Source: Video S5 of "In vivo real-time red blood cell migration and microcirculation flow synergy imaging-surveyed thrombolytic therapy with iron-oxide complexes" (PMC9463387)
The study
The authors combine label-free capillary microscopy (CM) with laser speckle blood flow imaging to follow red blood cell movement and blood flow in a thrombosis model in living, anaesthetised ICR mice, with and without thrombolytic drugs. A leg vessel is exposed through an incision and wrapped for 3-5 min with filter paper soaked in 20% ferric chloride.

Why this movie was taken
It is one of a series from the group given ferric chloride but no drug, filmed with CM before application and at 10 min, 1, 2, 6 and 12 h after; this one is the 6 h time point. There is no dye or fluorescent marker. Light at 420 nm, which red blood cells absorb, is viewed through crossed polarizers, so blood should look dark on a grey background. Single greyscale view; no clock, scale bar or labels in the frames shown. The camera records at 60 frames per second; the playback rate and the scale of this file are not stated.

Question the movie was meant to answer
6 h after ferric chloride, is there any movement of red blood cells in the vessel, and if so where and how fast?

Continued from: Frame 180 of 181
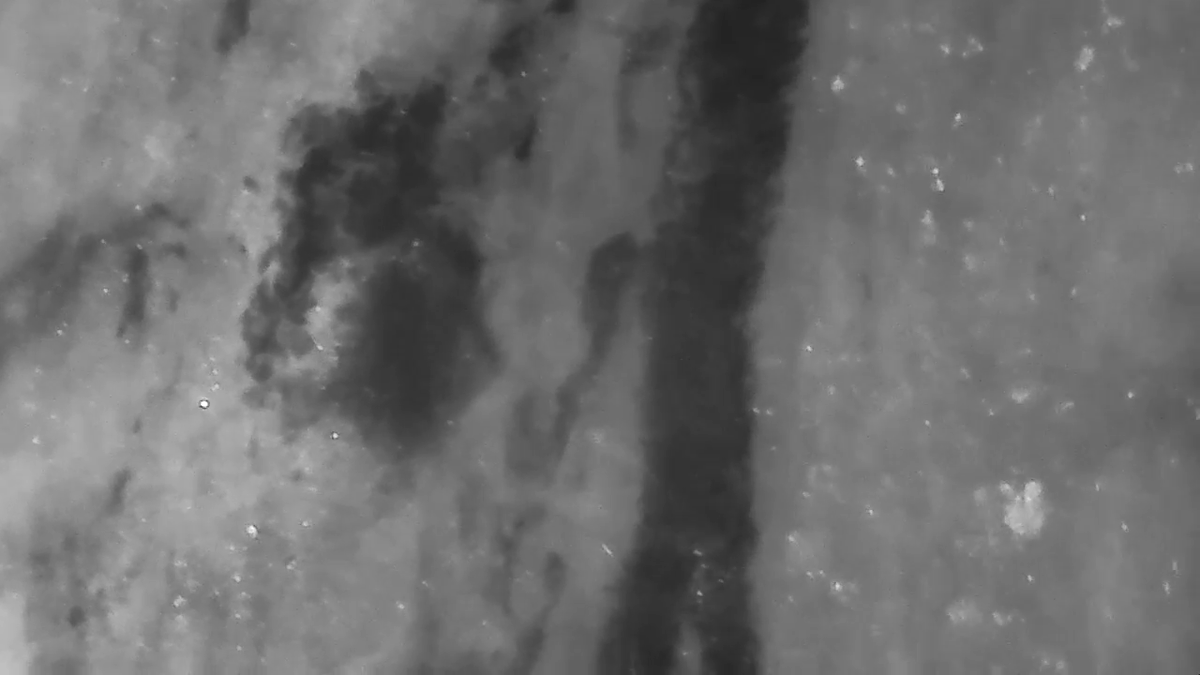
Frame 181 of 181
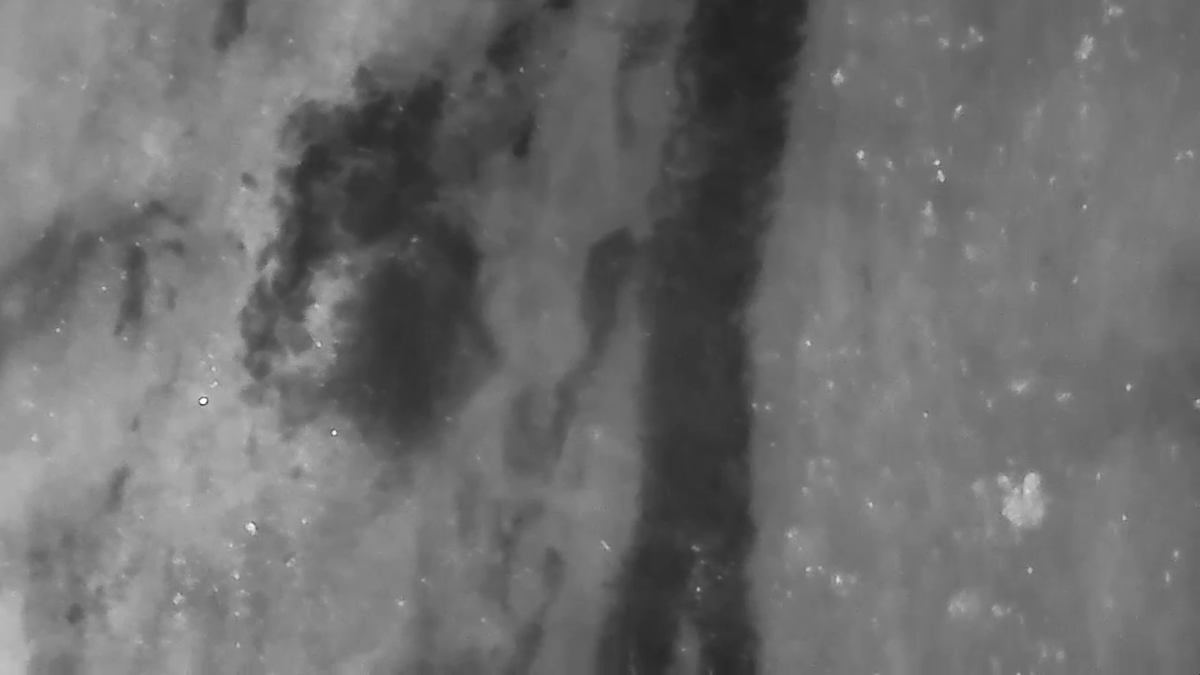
The soft tissue shifts only slightly in this last step, and the red cells again show no movement of their own. The sweep across the vessel has nearly ended. What remains is a small slide, mostly along the main vessel: about three per cent of its width around the patch, four at the vessel and eight beyond it. This is the same graded shear as before, with the pull acting from the far side; whether a breath, muscle or handling supplies it cannot be told.

Because the slide runs along the vessel, it could look like slow flow, but the flecks over the lower vessel and the side branch's attachment move about equally, and no gap or cluster passes them. The patch keeps its rounded lump, marginal clumps and pale gap, as clotted blood would. The final step therefore leaves the 6 h answer unchanged: the vessel is filled with red cells but shows no resolvable flow. Stasis or clot is likely, though fast or fine flow deep in the column is not excluded.

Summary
Heart-driven pressure normally moves red cells through a leg vessel, while intact endothelium restrains clotting. Ferric chloride is known to strip that lining, partly through red-cell lysis, and so to activate platelets and coagulation [PMC4116643]. In this mouse, 6 h after injury and without drug, haemoglobin absorption shows the main vessel still filled with red cells, and a side branch that stays filled from when it enters view. Thin neighbours hold red cells only in broken segments.

What moves is the tissue. Between frames 1 and 48 it shifts by more than three and a half vessel widths and never fully returns, so displacement of the limb, stage or field probably contributes. Rests and jerks follow, with shear graded from the far side to the patch clearest at 70-72, 97-103 and 115-119. Sharp rests at 36-46, 79-97 and 146-153 reveal no independent red-cell movement. The ragged patch keeps its lobes through every jolt, as cohesive clot would. If the file keeps the 60 frames per second, it spans only about 3 s; playback timing is unstated.

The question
Largely answered: I saw no red-cell movement relative to vessel walls, so there is no place or speed of flow to report. In the sharp rests the main column's mottling and scalloped margin stay fixed, within about one per cent of the vessel's width of their places on the wall, and no gap or cluster passes them. A drifting pattern with about a third of the mottling's contrast would have been noticed. In the movie taken before ferric chloride, the pattern inside the dark vessel changes between consecutive frames while adjoining tissue keeps its own; at 6 h both persist. That contrast supports stalled red cells. It is not proof, because even before injury no cells could be followed in the dark column, so fast, fine or deep flow could go unseen. Apparent motion along the vessel, as at 97-103 and 180-181, is shared by the surrounding tissue. Without a scale or time base, I cannot convert these limits to a speed.

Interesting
1. The patch combines a clumped, lobed upper part with a smooth lower part, separated by a pale gap (95, 181). The same patch is present in the 2 h and 12 h movies, so it predates this time point and is long-lived. It may be leaked, clotted blood beside confined or deeper blood; confidence is moderate for clot and low for that distinction. Iron residue could also darken it. Sections stained for red cells, fibrin and iron would test this.

2. A scalloped, thinner dark layer lines the main vessel's patch-facing side (95, 151) and never shifts along it. It could be red cells held against injured wall, or a leak or overlapping small vessels. Confidence is low. Depth-resolved imaging with endothelial and fibrin labels would distinguish them. The vessel's broad lower end, by contrast, is a fork, seen here as a pale cleft (78-95, 156-181) and in full at 2 h.

3. Tissue beyond the vessel is repeatedly pulled farther than the patch, so an injured vessel and any clot experience shear. Graded motion is fairly certain, but its cause is not. The jerks vary in size, direction and spacing and have no detectable period, so breathing is not shown. Nor is it excluded: other work reports roughly 165 to 260 breaths per minute in mice before and during light inhaled anaesthesia [PMC8493718], and at 60 frames per second this short clip would hold only about 8 to 13 breaths. Muscle, handling or repositioning would also fit; the 12 h movie shows the field being moved widely across the limb. Synchronised respiration and ECG recordings, with limb immobilisation, would test the driver.

